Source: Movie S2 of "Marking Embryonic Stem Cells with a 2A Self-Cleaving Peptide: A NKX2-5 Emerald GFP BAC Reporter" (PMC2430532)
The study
The authors build modular reporter cassettes and use one to make a mouse E14 embryonic stem cell line carrying a human BAC in which emerald GFP (EmGFP) is linked through a 2A peptide to NKX2-5, an early heart muscle marker. They follow the reporter as the cells differentiate.

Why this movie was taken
It is the phase microscopy view of one region of a culture differentiated by a hanging-drop protocol for heart muscle cells, at day 11. The same region was filmed for GFP fluorescence (Movie S1) and through a rhodamine filter as an autofluorescence check (Movie S3). This movie is a single panel in transmitted light, so colours and brightness do not report EmGFP. No treatment is described. The printed clock, read as hours:minutes:seconds, runs from 0 to about 1 min 26 s over 201 frames, about 0.43 s apart on average. The first frame is blank white. No scale bar is given.

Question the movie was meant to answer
Do the cells in this region move, and if so where, how and with what timing?

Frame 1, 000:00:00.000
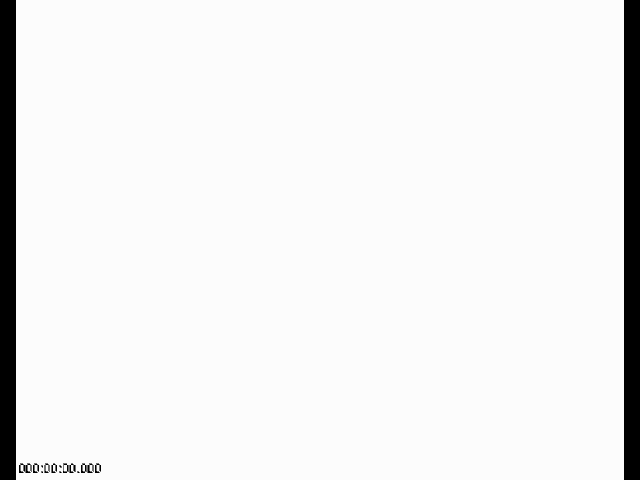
The system is a mouse embryonic stem cell culture that has spent eleven days differentiating by a hanging-drop protocol, in which cells gather into embryoid bodies and give rise to mixed tissues, some of them heart muscle. Cells entering the cardiac lineage switch on NKX2-5, a transcription factor that helps drive genes for the contractile apparatus. In this line, a human BAC carries NKX2-5 joined through a 2A peptide to EmGFP, so the two proteins are made from one message but separate during translation.

In cultures like this, young cardiomyocytes often beat spontaneously by day 11. Pacemaker-like cells depolarise, calcium rises and sarcomeres shorten, then calcium is pumped away and the cells relax; gap junctions pass the excitation on, so coupled cells twitch together, and passive neighbours get tugged along. The movie asks whether this region does so. Beating should appear as brief, repeated displacements that return to the same place, unlike crawling, which would barely register within a minute or two. With only a few frames per second, fast twitches may be caught only in part.

The state of the cells is still unknown: this opening frame is blank white, showing no tissue, so it gives no evidence of either rest or contraction.

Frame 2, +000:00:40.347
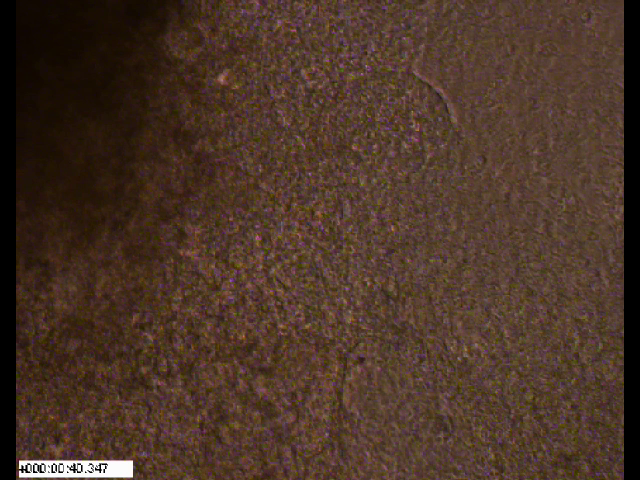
The embryoid body appears to have attached and spread into a layered outgrowth. Its dense core is many cells thick and blocks most of the transmitted light, while the surrounding tissue thins to a granular multilayer and then to a much flatter, smoother zone. In other embryoid body cultures, cells migrate and divide outward from the plated aggregate in this way over days, so this architecture was in place before filming. A sharp, curved boundary separates a rounded lobe of the thicker tissue from the flat zone; it could be the lobe's free edge or the wall of a small fluid-filled cyst.

Beating areas often form in the thicker outgrowth near such a core, where cardiomyocytes pack closely enough to couple, so that is a reasonable place to look. Cell type cannot be read from this contrast, and with only a blank frame for comparison, this single view cannot show whether the tissue is contracting or at rest.

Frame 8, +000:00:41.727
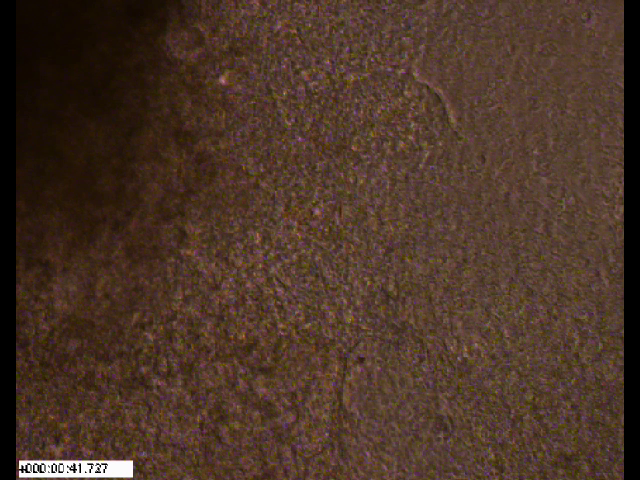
The thicker outgrowth appears to contract abruptly after a quiet spell. From 40.35 to 41.50 s the tissue holds still, then within one 0.22 s step the lobe's curved edge flattens, kinks and draws slightly inward, while the granular multilayer between it and the dense core is rearranged. The flat zone and the dark spot beside the lower cleft stay put, so neither stage drift nor a whole-field focus change explains this well, although video compression may exaggerate the change in fine texture.

A shift this sudden across many cells is far too fast for crawling and fits a coupled twitch: probably an action potential spread through gap junctions, calcium rose, and sarcomeres shortened almost together. The lobe edge may be pulled passively by contracting neighbours. Relaxation has not yet been seen, so a return to the earlier shape is the test of a beat. Movement alone does not show which cells express NKX2-5.

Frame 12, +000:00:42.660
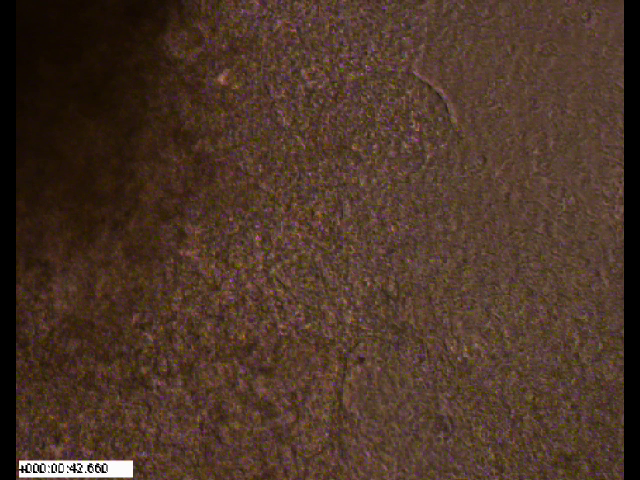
The outgrowth relaxes, completing what now looks like a single beat. By 41.96 s, one 0.23 s step after the contracted view, the lobe's edge has lost its kink and bulged back out into a smooth arc, and the granular multilayer beside the core has shifted back with it. About a seventh of the lobe's displacement remains at that moment and is almost gone by 42.22 s, after which the tissue holds its resting shape through 42.66 s. This return meets the test set earlier and argues against tearing, detachment or crawling, which would leave a lasting change.

Underneath, calcium is probably pumped back into the sarcoplasmic reticulum and out through the sodium-calcium exchanger, so myosin lets go of actin and stretched cells and matrix recoil. Most of the displacement came and went within about 0.46 s and was caught in just one frame, so its true peak may have been missed. No second beat follows within 0.9 s of the contracted view, so any rhythm is slow or irregular; one beat cannot set a rate.

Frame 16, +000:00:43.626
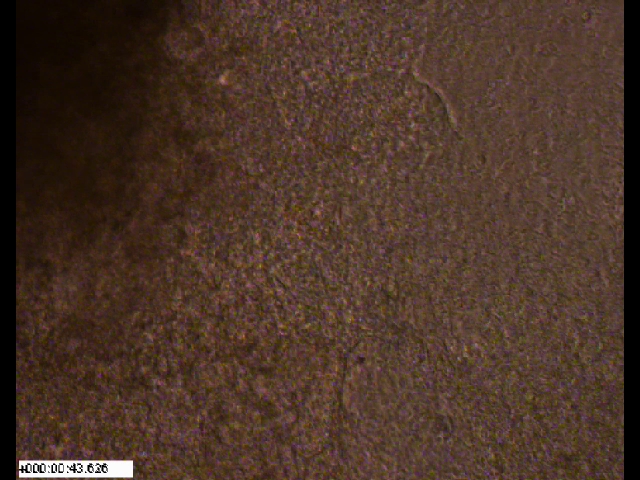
The outgrowth contracts a second time, which strengthens the reading of spontaneous beating. It rests through 43.18 s with the lobe's edge in a smooth arc and has begun to shift slightly by 43.40 s; then by 43.63 s the edge flattens and kinks again while the granular multilayer beside the core shifts. The flat zone and the dark spot by the cleft again stay put. Because the same tissue deforms in much the same way, the same coupled cells are probably pulling on the same attachments each time, with the lobe edge perhaps still a passive passenger.

The two contracted views are 1.90 s apart; allowing for the sampling, the onsets are about 1.5 to 1.9 s apart, or roughly 30 to 40 beats per minute if regular. One interval cannot establish regularity. During the quiet phase, pacemaker-like cells probably drift toward threshold through HCN current and calcium cycling, then fire their neighbours. Relaxation from this beat is not yet seen.

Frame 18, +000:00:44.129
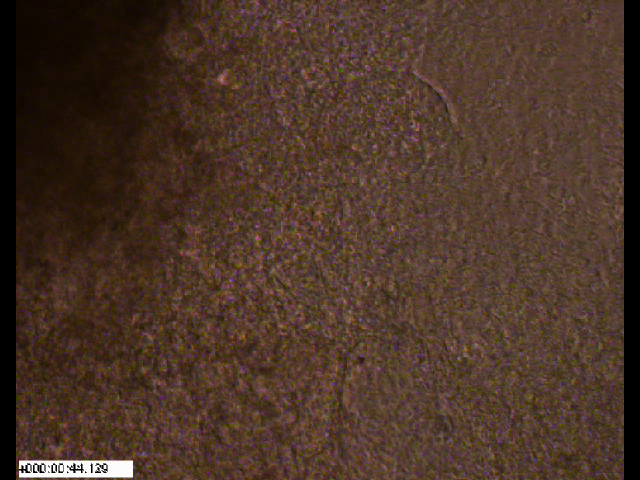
The outgrowth relaxes from its second contraction and returns to rest, so two beats have now followed the same course. By 43.87 s, 0.25 s after the contracted view, the lobe's edge has lost its kink and again forms a smooth arc, and the granular multilayer beside the core has shifted back. Little further change is seen by 44.13 s, which suggests that most of the recoil was over within one frame step.

The second displacement had begun by 43.40 s and was nearly gone by 43.87 s; with the tissue fully at rest at 43.18 s, it lasted less than about 0.7 s. Shortening and recovery therefore take up at most about a third of the 1.9 s between contracted views. Such full recovery fits cells that probably clear their calcium well before the next excitation, while stretched neighbours and matrix help restore their length. If a steady pacemaker drives this tissue, the next contraction should come near 45.5 s; a clear departure would point to irregular firing.

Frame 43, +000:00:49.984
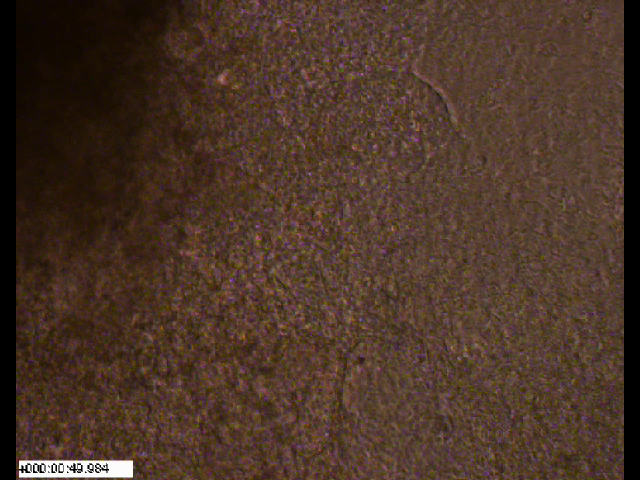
The outgrowth keeps beating through this interval, contracting three more times. The lobe's edge kinks and draws inward at 45.33 s, at 47.40 s, and again across two neighbouring frames at 49.27 and 49.49 s; each time the granular multilayer beside the core shifts with it, and the tissue is back at rest within about 0.7 s of its last resting view. By 49.98 s the edge is once more a smooth arc. The third twitch, displaced by a similar, partial amount in two frames 0.22 s apart, was probably caught on either side of its peak.

The beat near 45.5 s expected from a steady pacemaker therefore arrives, and the five beats so far are about 1.7 to 2.1 s apart, roughly 30 per minute. Pacemaker-like cells are probably reaching threshold at a similar rate in each cycle, and the same coupled cells respond each time. Between twitches the tissue regains its resting shape, with no creep or sustained contracture, which fits calcium falling low enough in each pause for sarcomeres to relax fully.

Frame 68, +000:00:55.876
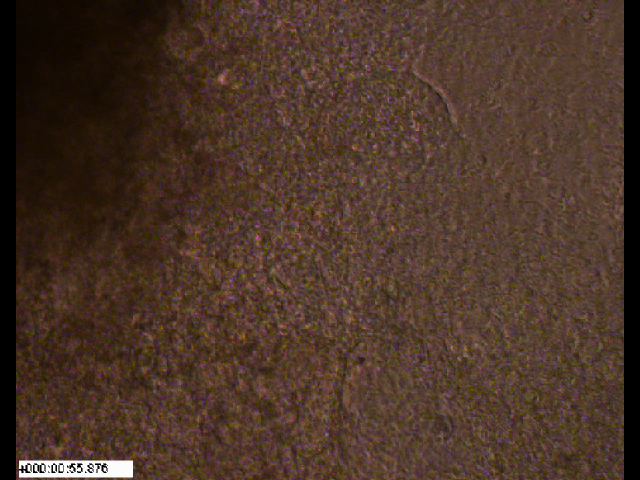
The outgrowth beats three more times between 49.98 and 55.88 s, and is back at rest in this view, with the lobe's edge in a smooth arc. Contraction shows at 51.38 s, fading by 51.63 s, and at 55.11 to 55.33 s. Between them, at 53.21 and 53.54 s, the lobe and multilayer are displaced by only about a quarter as much as in the largest beats. Those two frames are separated by a longer gap than usual, so the peak of a normal twitch probably fell unseen between them, with the frames catching its start and end; a weaker contraction cannot be ruled out.

Eight beats have now come about 1.9 to 2.0 s apart with none skipped, which is what a pacemaker drifting to threshold at a nearly constant rate would produce. The flat zone and the dark spot by the cleft stay put throughout, so each pull remains local to the thicker tissue. Every beat reverses, which suggests that calcium is cleared and the stretched matrix restores length before the next excitation.

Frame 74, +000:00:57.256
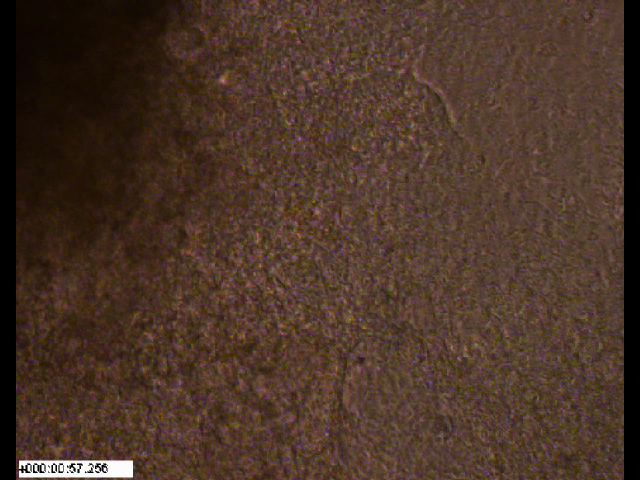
The outgrowth contracts again, its ninth beat, after holding still for at least 1.15 s. From 55.88 to 57.03 s the lobe's edge stays a smooth arc and the granular multilayer keeps its pattern; then, by 57.26 s, the edge flattens and kinks while the multilayer shifts.

Tissue on the two sides moves in opposite directions: cells inside the lobe are drawn back toward the core, while the multilayer and, by a smaller amount, the bright spot beside the dense core move out toward the lobe. They converge on the zone where lobe and multilayer meet. The lobe's interior travels farthest, nearly twice as far as the multilayer and farther than its own edge, so contracting cells probably lie in the lobe as well as in the multilayer, and the edge is perhaps pulled along. The flat zone and the cleft hardly move. Coupled cells on both sides seem to fire nearly together.

This beat comes 13.63 s after the second, seven cycles of about 1.95 s, all of them seen, so pacing is close to steady near 30 beats per minute. Relaxation remains to be seen.

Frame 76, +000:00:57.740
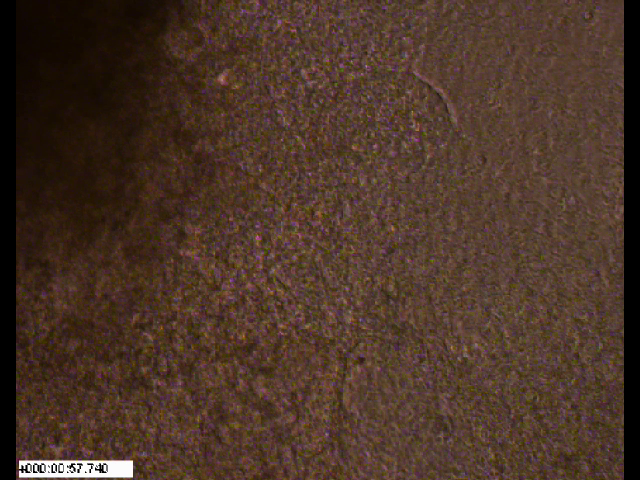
The outgrowth relaxes from its ninth beat, which again meets the test of full recovery. By 57.51 s, 0.25 s after the contracted view, the lobe's edge has lost its kink and forms a smooth arc, and the granular multilayer has settled into a pattern that it still holds at 57.74 s. With the tissue at rest at 57.03 s, nearly all of the displacement lasted less than about 0.48 s, in keeping with earlier beats, so these cells probably handle calcium similarly from beat to beat, clearing it quickly enough for myosin to release actin while stretched matrix and neighbours restore length.

The bright spot beside the dense core slips back toward the core as the lobe springs outward. Contraction had therefore drawn both toward the tissue between them, which supports shortening centred there. A steady rhythm of about 1.9 to 2.0 s would bring the next contraction near 59.2 s.

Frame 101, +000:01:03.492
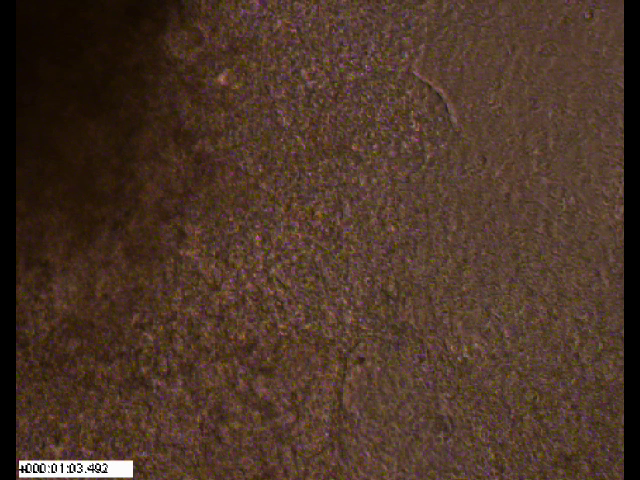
The outgrowth contracts three more times between 57.74 and 63.49 s and is relaxed in this view. The lobe begins to draw inward at 58.88 s and is well contracted at 59.10 s, close to the time a steady pacemaker would have fired it; it contracts again at 60.96 s, and once more across 62.80 and 63.02 s. Each time the multilayer and the bright spot beside the core move toward the lobe, then all return to the same positions.

Twelve beats have now come about 1.9 to 2.0 s apart, with small differences that the frame spacing can largely explain. The two-frame beat at the end shows that the tissue stays partly shortened for at least 0.22 s, so the twitch is brief but not instantaneous. Between beats the cells regain the same resting length, with no crawling or sustained contracture, which fits low diastolic calcium and steady anchorage to matrix and neighbours.

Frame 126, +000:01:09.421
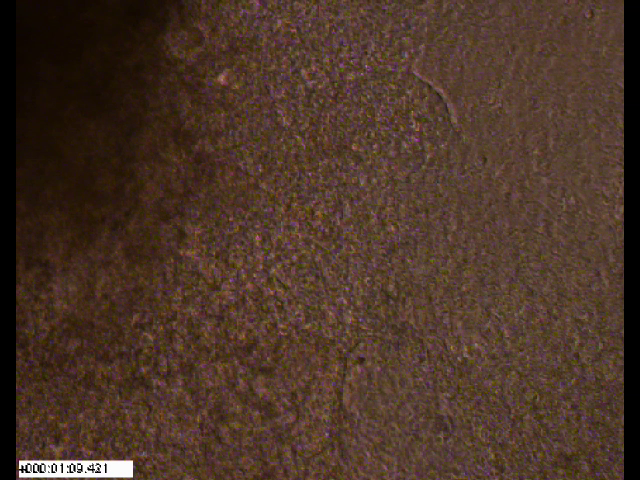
The outgrowth beats three more times between 63.49 and 69.42 s, contracting at 64.86, 66.81 and 68.72 s, and is relaxed again in this view with the lobe's edge in a smooth arc. The lobe is drawn back and the multilayer moves out to meet it each time, while the flat zone and the dark spot by the cleft stay put. The last of these beats has already begun at 68.50 s.

The tissue has now beaten fifteen times without a skipped cycle, about 1.9 s apart on average, so excitation seems to reach the coupled cells reliably each time a pacemaker fires. The direction and extent of movement also repeat, which suggests that calcium release and the attachments being pulled are much the same from beat to beat. There is no creep, contracture or detachment, so the cells recover fully in each pause.

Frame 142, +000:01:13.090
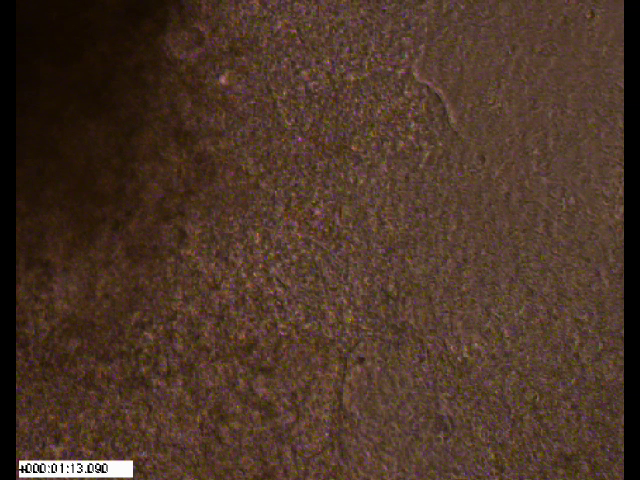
The outgrowth contracts in this view, its seventeenth beat, having also contracted at 70.78 s, with a little displacement left at 71.00 s. It then rests from 71.25 through 72.84 s before the lobe's edge flattens and kinks by 73.09 s and the multilayer moves toward the lobe. The bright spot beside the dense core shifts slightly the same way, and the flat zone and the dark spot by the cleft stay put. The deformation repeats the earlier pattern, so the same coupled cells probably shorten against the same attachments.

This pause is longer than usual: the contracted views are 2.31 s apart, and the frames before each onset put the interval at no less than about 2.06 s. The first two onsets were no more than 1.9 s apart, so the rhythm truly varies from beat to beat, even though it averages about 1.96 s. A slower drift to threshold in the pacemaker-like cells is one possible reason; the gap is too short for a wholly missed cycle. Relaxation from this beat is not yet seen.

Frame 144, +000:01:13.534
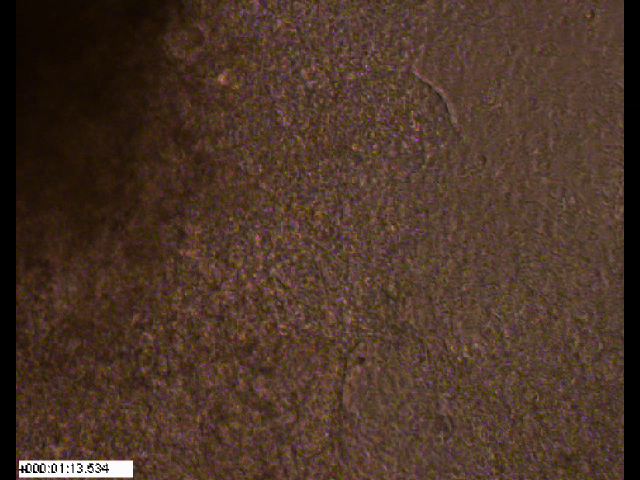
The outgrowth relaxes from its seventeenth beat, so this contraction too is reversible. By 73.31 s, 0.22 s after the contracted view, the lobe's edge has lost its kink and regained most of its arc, and by 73.53 s it is a smooth curve again with the multilayer's texture settled. The bright spot beside the dense core slips slightly back toward the core, as after earlier beats, which supports shortening centred in the tissue between spot and lobe.

Recovery is again largely over within one frame step, so these cells probably still clear calcium quickly, with stretched matrix and neighbours restoring their length; nothing suggests slowing or fatigue over the 31 s since the first beat. The tissue was still relaxed at 72.84 s, so its whole displacement lasted under about 0.7 s. A rhythm of 1.9 to 2.0 s would bring the next contraction near 75 s.

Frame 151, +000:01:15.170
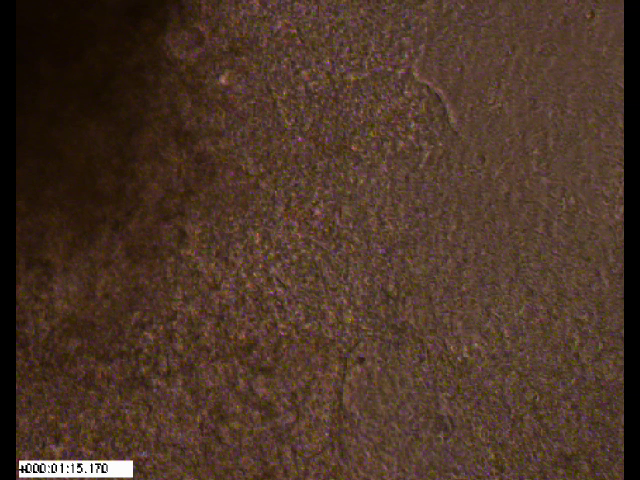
The outgrowth contracts for the eighteenth time, close to when a steady pacemaker would have fired it. It rests from 73.53 through 74.94 s with the lobe's edge in a smooth arc, then by 75.17 s the edge kinks and flattens and the multilayer shifts toward it. The bright spot beside the dense core moves slightly the same way, and the dark spot by the cleft stays put. This recurrence in the same place suggests that excitation again reached the same coupled cells, triggering calcium release and shortening.

The contracted view comes 2.08 s after the previous one, so the cycle is back toward its usual length after the longer pause before that beat. The 33.44 s since the first beat span 17 cycles averaging about 1.97 s, with none skipped. Firing near 30 beats per minute is thus well established, with modest beat-to-beat variation. Relaxation is still to come.

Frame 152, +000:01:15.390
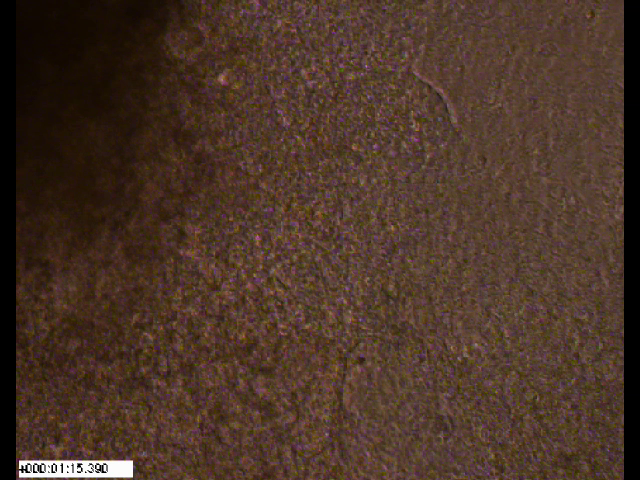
The outgrowth relaxes from its eighteenth beat, so every contraction so far has reversed. By 75.39 s, 0.22 s after the contracted view, the lobe's edge has lost its kink and bulged back into a nearly smooth arc, and the neighbouring multilayer has shifted back toward the core. The bright spot beside the dense core slips back slightly with it, and the dark spot by the cleft stays put, so recoil is again local rather than a movement of the whole culture.

With the tissue still relaxed at 74.94 s, nearly all of the displacement lasted less than about 0.45 s, in line with the briefest earlier beats. With a period near 2 s, these cells spend over three-quarters of each cycle at or close to rest, probably long enough to reload the sarcoplasmic reticulum with calcium and recover excitability, which would help keep successive twitches alike. A steady rhythm would bring the next contraction near 77.1 s.

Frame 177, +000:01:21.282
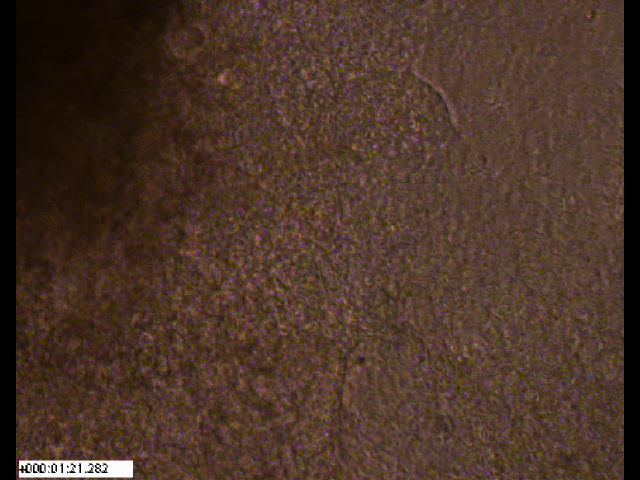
The outgrowth contracts three more times between 75.39 and 81.28 s and has just returned to rest in this view. The beat expected near 77.1 s arrives on time: the lobe is drawn inward at 76.88 s and is still partly displaced at 77.12 s. Further contractions show at 79.00 s, fading by 79.21 s, and at 80.84 s, fading by 81.07 s. In each, the multilayer moves toward the lobe and then back, and the tissue regains its smooth edge.

These beats come about 1.7 to 2.1 s apart as sampled, so pacemaking continues near 30 per minute. All three were caught in two frames about 0.21 to 0.24 s apart, the second less displaced than the first, which shows the tissue part way through its recoil. Between beats the cells hold the same resting length, with no contracture or creep, which fits low diastolic calcium and intact anchorage.

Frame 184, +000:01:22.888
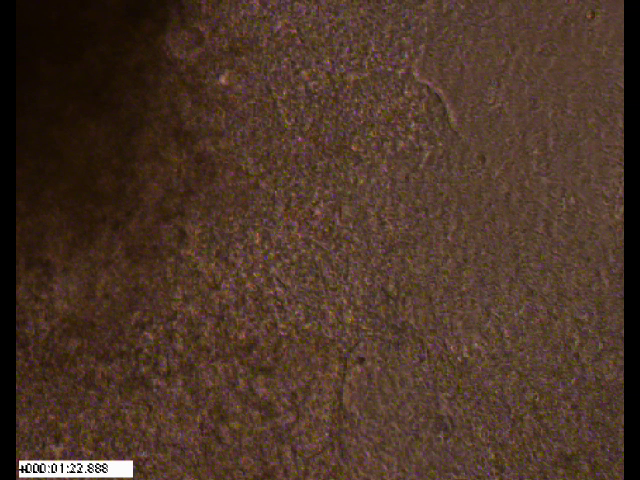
The outgrowth contracts for the twenty-second time. It is relaxed from 81.28 to 82.63 s, then by 82.89 s the lobe's edge flattens and kinks while the granular multilayer beside the core moves toward it. The bright spot next to the core shifts slightly the same way, and the dark spot by the cleft and the flat zone stay put. Compression could blur the texture but would not readily produce the same converging movement each time, so the same coupled cells have probably been excited again and pulled on the same attachments.

This contracted view comes about 2 s after the previous one. The 7.72 s since the beat at 75.17 s span four cycles averaging 1.93 s, and the 41.16 s since the first beat span 21 averaging 1.96 s, all observed. Pacemaker-like cells therefore probably drift to threshold at a similar, though not identical, rate each cycle. Relaxation is still to come.

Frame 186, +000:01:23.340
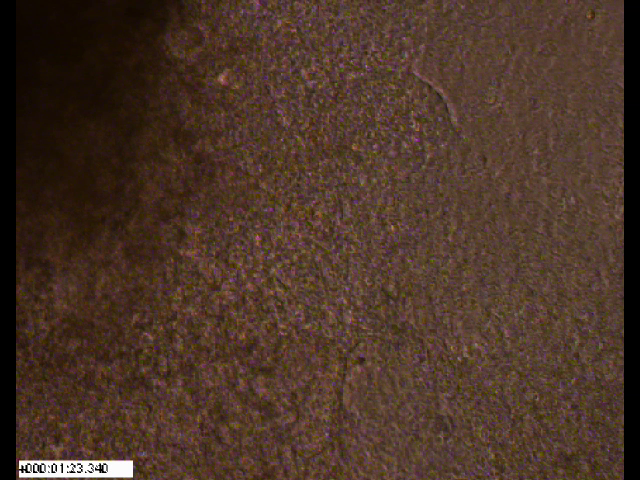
The outgrowth relaxes from its twenty-second beat, so every contraction so far has reversed. By 83.12 s, 0.23 s after the contracted view, the lobe's edge has lost its kink and bulged back into an arc. The granular multilayer has moved into a pattern that it largely keeps at 83.34 s. The dark spot by the cleft and the flat zone stay put. The bright spot beside the core slips slightly back toward it, as after earlier beats.

With the tissue relaxed at 82.63 s, nearly all of the displacement lasted less than about 0.49 s, much like the earlier well-bounded beats. The cells therefore show no obvious slowing of recovery over 41 s, which suggests that calcium removal and the elastic recoil of matrix and neighbours remain effective, though the sampling would hide modest changes. A steady rhythm would bring the next contraction near 84.8 s.

